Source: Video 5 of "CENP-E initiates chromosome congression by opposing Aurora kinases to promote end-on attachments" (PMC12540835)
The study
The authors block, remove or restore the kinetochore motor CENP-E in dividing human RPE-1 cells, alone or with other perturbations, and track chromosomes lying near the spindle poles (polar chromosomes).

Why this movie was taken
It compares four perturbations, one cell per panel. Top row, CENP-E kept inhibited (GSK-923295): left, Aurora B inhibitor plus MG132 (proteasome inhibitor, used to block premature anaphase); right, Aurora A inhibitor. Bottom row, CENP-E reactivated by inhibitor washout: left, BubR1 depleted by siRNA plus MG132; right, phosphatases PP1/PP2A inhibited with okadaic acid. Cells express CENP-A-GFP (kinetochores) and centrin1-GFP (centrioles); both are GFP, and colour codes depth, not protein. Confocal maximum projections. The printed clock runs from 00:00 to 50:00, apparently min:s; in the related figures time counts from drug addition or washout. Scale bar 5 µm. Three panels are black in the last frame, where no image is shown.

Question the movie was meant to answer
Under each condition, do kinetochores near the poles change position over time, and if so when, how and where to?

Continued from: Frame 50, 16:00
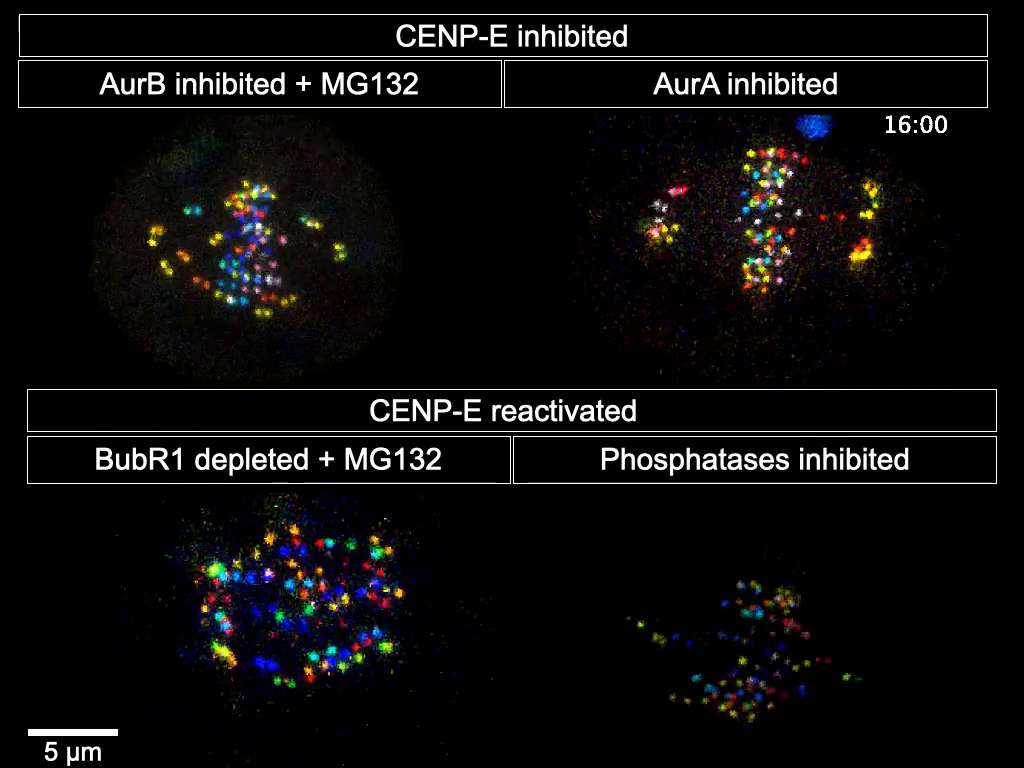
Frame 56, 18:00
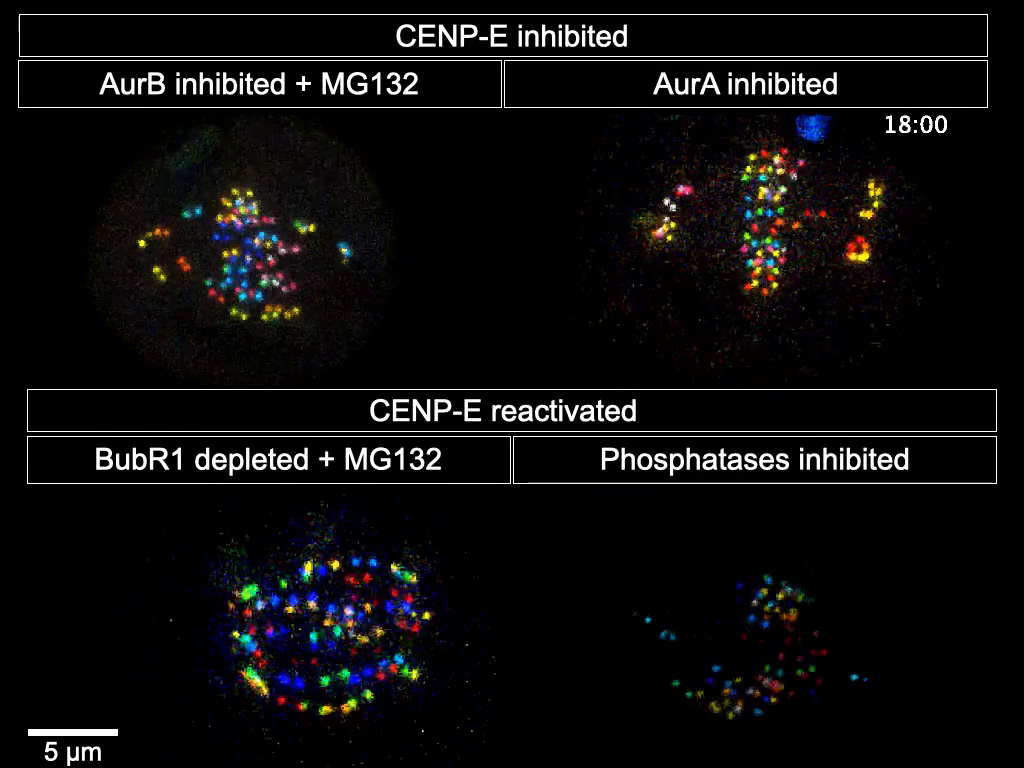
Without CENP-E activity, the Aurora A-inhibited cell is bringing in its next chromosome. The sister pair trailing in the gap gains about 1 µm on the plate in two minutes, and its leading sister now nearly reaches the edge. The pole groups stay behind, again consistent with individual kinetochores gaining microtubule attachments.

With Aurora B blocked, one pair still facing the plate has inched in by about 0.3 µm while its polar neighbour shifted slightly outward. In the other pole group, a pair now stretches along the spindle axis, but the pair stretched at 16:00 has become compact again without clear progress. Stretch alone therefore does not predict departure, perhaps because attachments are gained and lost.

In the okadaic acid cell, the pair that left the second pole kept moving in until 17:00 and is now lost; it had been drifting toward the limit of the imaged depth, so its arrival is not shown. That pole keeps its bright spot and a neighbouring pair, while the stray plate pair lies out toward it. The first pole shows only its doublet. The plate has bent into an open crescent, consistent with insecure attachments. BubR1-depleted kinetochores mostly drift together, still spread between side groups without a plate.

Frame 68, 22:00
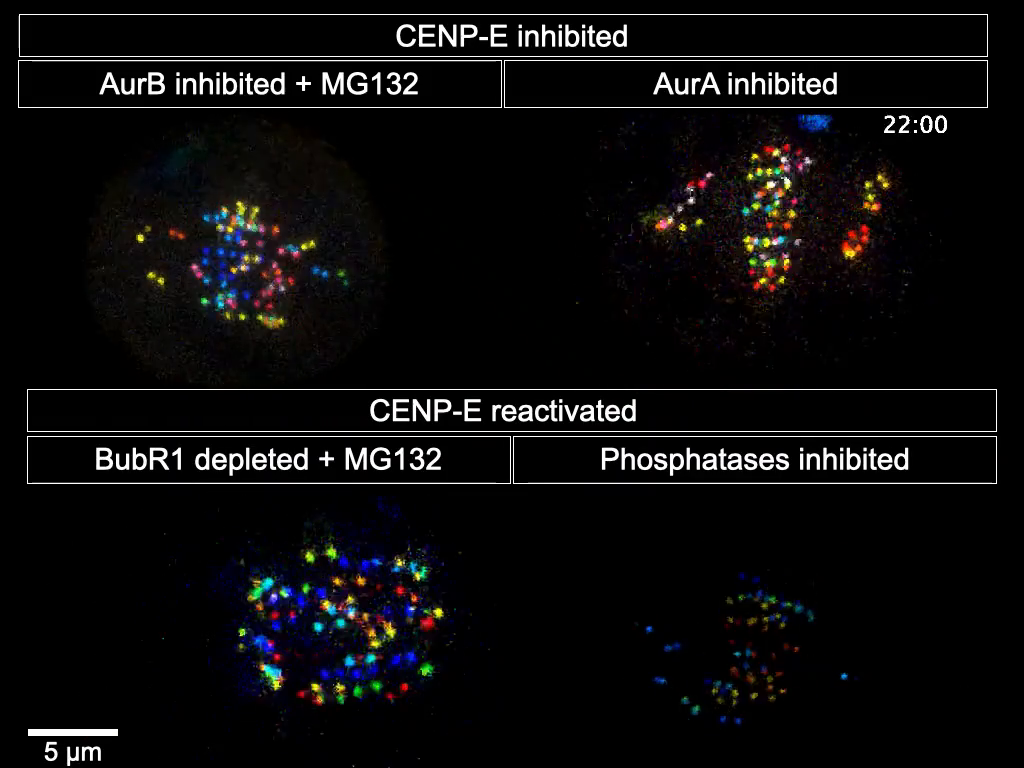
Blocking Aurora B now releases several polar chromosomes over the same few minutes, still without CENP-E activity. On one side, two sister pairs have crossed their last 0.7 to 1 µm and touch the plate, and a third has moved about 0.8 µm inward. From the opposite pole, a pair has travelled about 1.3 µm, even though the plate itself drifted about 0.6 µm away from it. The spots left behind hardly moved plateward, so the poles are not simply collapsing inward; some of those spots may be centrioles. Probably more kinetochores are now holding microtubules well enough to congress.

With Aurora A blocked, the trailing gap pair has joined the plate. The opposite pole group is stretching plateward, its leading kinetochores roughly 1.2 µm nearer, while the group this pair left stays put.

In the okadaic acid cell, one pole stays cleared, with only its bright doublet left, whereas the other still has a waiting pair and the stray pair close by. The crescent has straightened but its middle is still sparse, so attachments probably stay insecure even though most polar chromosomes have come in. BubR1-depleted kinetochores reshuffle without forming a plate.

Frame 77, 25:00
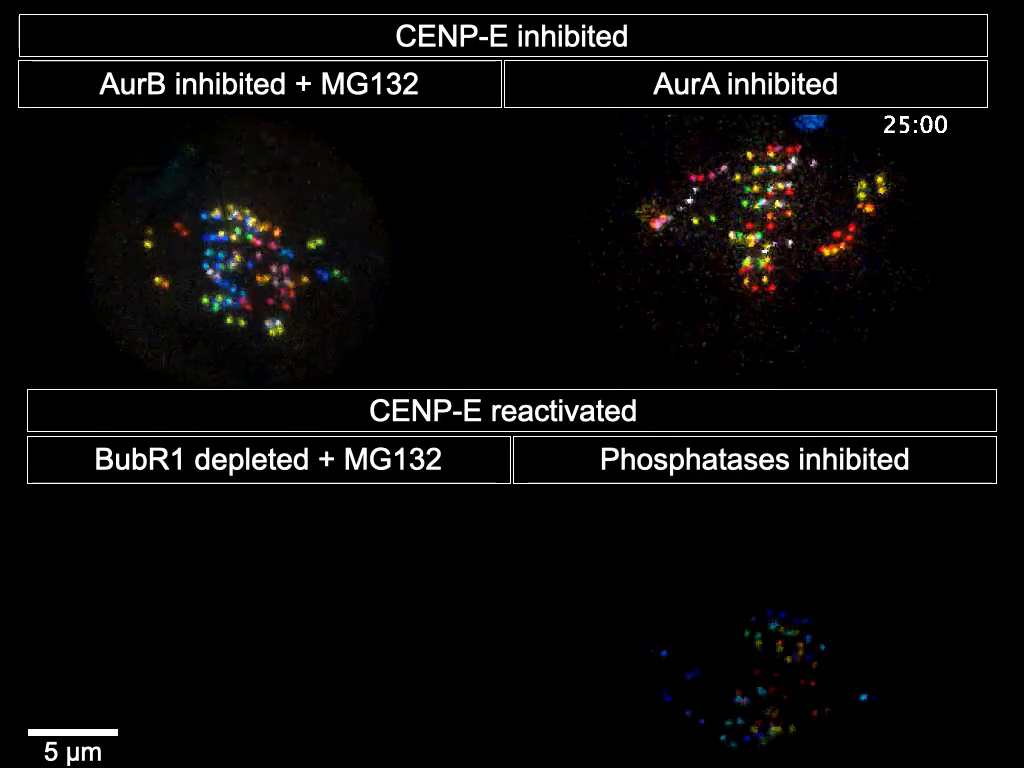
With CENP-E still blocked, the Aurora A-inhibited cell is now releasing chromosomes from both poles. The group that had stayed put is stretching toward the plate: its leading kinetochores gain roughly 1 µm after allowing for plate drift, while the neighbouring polar kinetochores hold. On the other side, a sister pair closes about 1.2 µm on the plate edge and the leading kinetochores of the chain near it also advance, although the pole cluster does not. More kinetochores are probably gaining effective microtubule attachments.

With Aurora B blocked, the burst of congression has paused. The latest arrivals have settled into a smoother plate edge, but one pair that had been touching the plate now sits about 0.5 µm outside it, so contact does not guarantee retention.

The okadaic acid cell keeps a split, sparse-centred plate. One pole is still bare apart from its doublet; beside the other, one pair has edged slightly inward while the stray pair stays close to the pole. The BubR1-depleted cell was still plateless at 24:00; its panel is now blank, so its later fate is unknown.

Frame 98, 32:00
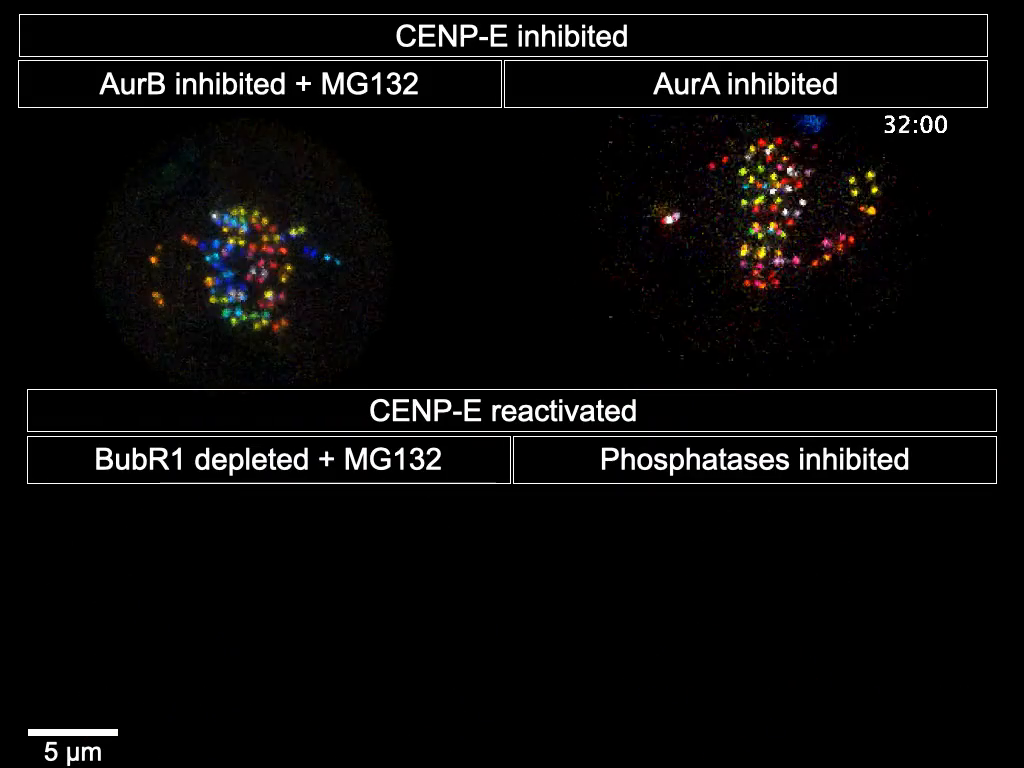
Blocking Aurora A has now drawn most visible chromosomes off one pole without CENP-E activity. The sister pair in the gap joined the plate, and most of the stretched group followed, leaving, within the depth imaged, one pair outside the plate and a compact bright doublet at the pole, probably mainly centrioles. From the other pole, the leading kinetochores formed a chain that reached the plate by about 29:00, and some have merged with its edge. Others lag, while a small cluster remains by the pole. Departures thus continue pair by pair, fitting separately gained microtubule attachments.

With Aurora B blocked, congression resumes slowly: one sister pair closes more than 1 µm onto the plate edge, another on the opposite side only keeps pace with the drifting plate, and the outermost spots hold; some may be centrioles.

In the okadaic acid cell, a clump of kinetochores broke away from one end of the plate by 28:00, then lay again along one bent chain in the last image at 29:00, consistent with insecure attachments. That is not anaphase-like separation toward the poles. One pole still shows only its doublet. The label has faded and the panel then goes blank, so its fate is unknown.

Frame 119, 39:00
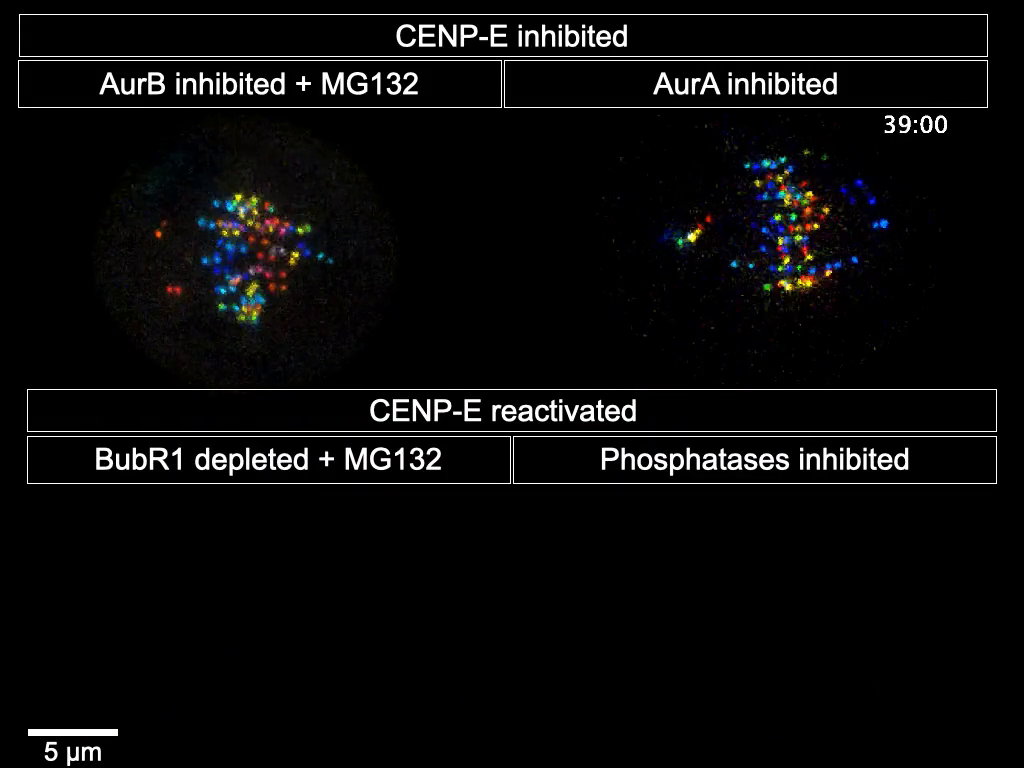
Blocking Aurora A continues to feed chromosomes into the plate without CENP-E. The chain from one pole has shortened as its leading kinetochores merged with the plate's edge. Its last one has gained about 0.6 µm on the plate, while the distance from this pole to the plate hardly changed, so most of that is its own congression. The remaining polar cluster still waits. The pair left outside the plate on the opposite side reached it by about 36:00, and that pole has come about 0.5 µm closer to the plate. More spots are visible beside it since imaging depth shifted at 35:00, so some chromosomes had remained there unseen, and another pair now shows at the plate's edge on that side.

With Aurora B blocked, the pair nearing the plate has apparently merged, and a pair that had waited near the same pole moves about 0.6 µm away from that pole's outermost doublet, mostly after 36:00. Such late, separate departures suggest that lowering kinase activity permits congression, while the timing probably depends on when each kinetochore gains effective microtubule attachment.

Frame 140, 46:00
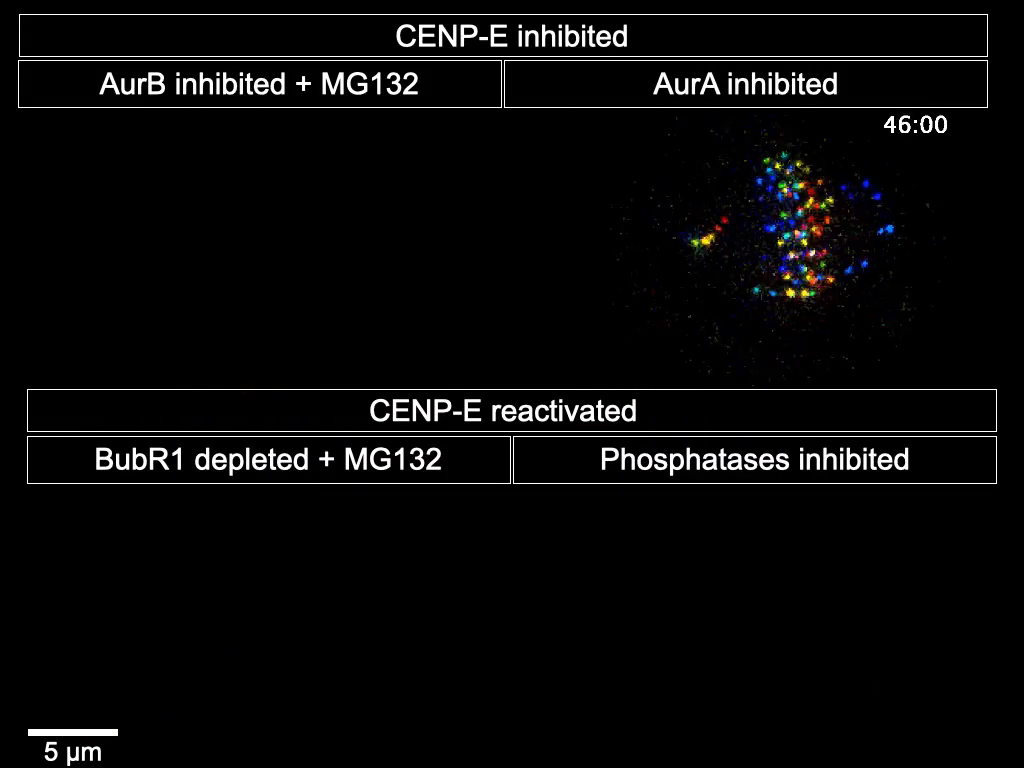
Congression without CENP-E has slowed in both cells still shown, as the remaining polar chromosomes mostly wait. With Aurora A blocked, the last kinetochores of the chain and the cluster near the same pole make no clear progress beyond cell drift. Both poles keep nearly the same distance from the plate. On the opposite side, the sister pair first seen at the plate's edge after the depth shift still lies just outside it, so reaching the edge does not mean prompt incorporation. Although this cell was not given MG132, its sisters have not separated by 46:00; the waiting chromosomes probably keep the spindle checkpoint active.

With Aurora B blocked, the plate rearranges locally, but beyond shared shifts of plate and pole the pairs near its edge and the outermost spots hold until 44:00, after which that panel is blank. Lower kinase activity therefore seems to permit congression without making it prompt or complete, perhaps because these kinetochores still lack productive microtubule contacts.

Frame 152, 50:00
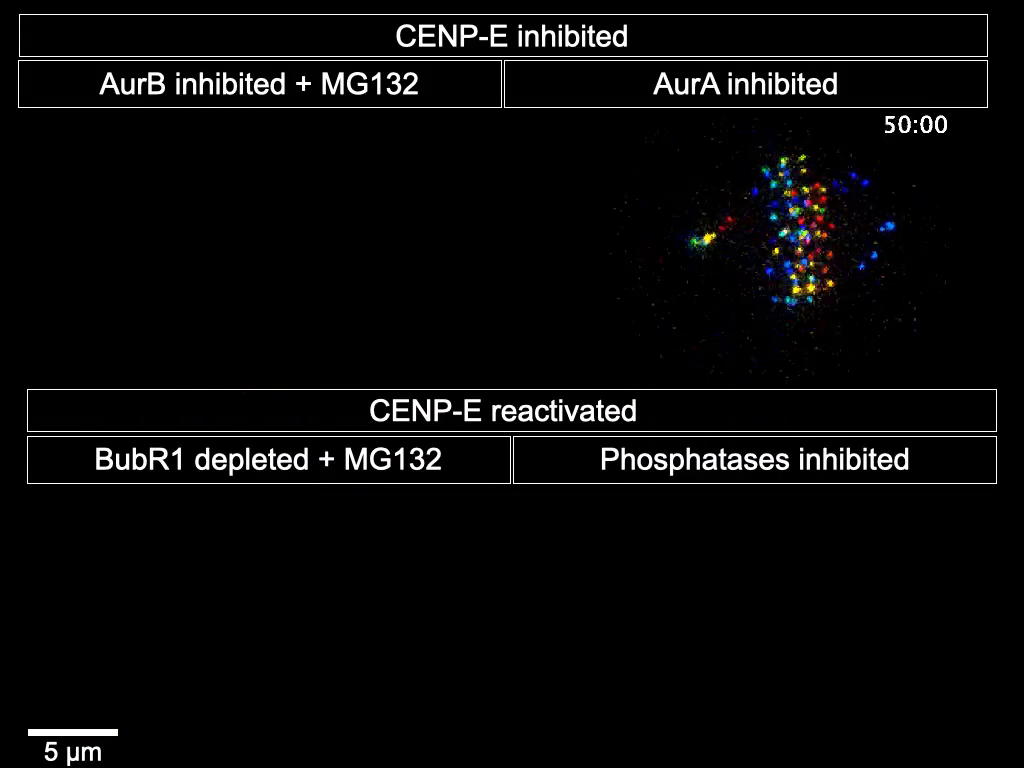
The Aurora A-inhibited cell, the only one still shown, keeps moving chromosomes individually without CENP-E, but not all of them toward the plate. On one flank of a pole, the two waiting sister pairs move about 0.6 and 0.9 µm plateward from 47:00, while a pair on the other flank has drifted about 0.4 µm back poleward since 46:00. The doublet between them, probably mainly centrioles, holds its distance, and the plate turns only slightly, so neither pole movement nor rotation readily explains both paths. The retreating pair has probably lost, or never gained, a balanced attachment to both poles.

At the plate's opposite face, a lagging pair is drawn in by about 0.8 µm and joins the edge. The small cluster by that pole still waits, and sisters remain together at 50:00, consistent with an active checkpoint. "Mostly wait" at 46:00 was too static. Aurora A inhibition appears to permit congression, but it remains incomplete here and can reverse.

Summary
Microtubules and kinetochore motors bring chromosomes to the equator, where end-on attachments hold sisters to opposite poles. Aurora kinases weaken these attachments; PP1 and PP2A oppose them. At 00:00, three cells had a plate plus chromosomes waiting at both poles; the BubR1-depleted cell was dispersed.

With CENP-E still blocked and Aurora B inhibited, polar chromosomes reached the plate from about 05:00–07:00, with a burst by 22:00 and slower arrivals until about 39:00. With Aurora A inhibited, pairs left singly from both poles: one reached the plate by 07:00, another by 11:00, and more from 16:00 to about 36:00. Progress then slowed, and one pair moved poleward near 50:00. Probably, lower phosphorylation lets individual kinetochores gain productive attachments; in fixed cells, acute Aurora A inhibition gave most such kinetochores end-on attachments (PMC12540731), but microtubules and phosphorylation were not imaged here.

With CENP-E restored but PP1/PP2A inhibited, chromosomes also congressed: one pole emptied pair by pair by about 13:00–19:00, and the other released at least one pair. Meanwhile the plate repeatedly loosened and shed a pair poleward. BubR1-depleted kinetochores reshuffled without forming a plate through 24:00.

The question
The movie answers partly. Under either Aurora inhibitor, kinetochores move from both pole regions to the plate without CENP-E activity, gradually and unevenly. Frames at 05:00, 13:00 and 22:00 show this for Aurora B, and 07:00, 16:00 and 25:00–32:00 for Aurora A; some remain polar at the end. With CENP-E reactivated, okadaic acid does not stop congression in this cell: about 13 spots near one pole fall to 4 by 13:00 and to 2, probably centrioles, by 19:00, although a few chromosomes stay by the other pole. BubR1-depleted kinetochores show no net gathering (00:00–24:00). In the paper's companion movies, CENP-E inhibition alone leaves both polar groups in place for over 30 minutes after a plate has formed, while washout alone brings most polar chromosomes in within about 20–35 minutes. Each condition here has one cell, panels end at different times, centrioles share the GFP label, and depth drift blurs identities.

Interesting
First, neighbours at one pole depart at different times: in the Aurora B-inhibited cell a stalled pair covered about 1.2 µm between 12:00 and 13:00. A local attachment event may trigger each departure. I am fairly confident of the asynchrony, less of the cause; imaging microtubules with Mad1 or Astrin would test it.

Second, in the okadaic acid cell polar chromosomes come in while the plate thins, refills and briefly sheds a clump. CENP-E transport may need less phosphatase activity than holding chromosomes in place. In other human cells, BubR1-bound PP2A matters more than KNL1-bound PP1 for end-on conversion (PMC5532248), so incomplete inhibition could also explain the difference from BubR1 depletion, as could tilt or spindle damage for the plate. Confidence is moderate; graded okadaic acid doses and 3D tracking would test it.

Third, the Aurora A-inhibited spindle shortens, from about 12.6 µm at 10:00 to 10.2 µm at 50:00 between the bright polar doublets. Shortening could bring polar kinetochores within reach of more microtubules, or merely narrow the gap. Confidence is low because tilt also shortens a projection; a separate centriole label, 3D pole distances and untreated controls would decide.

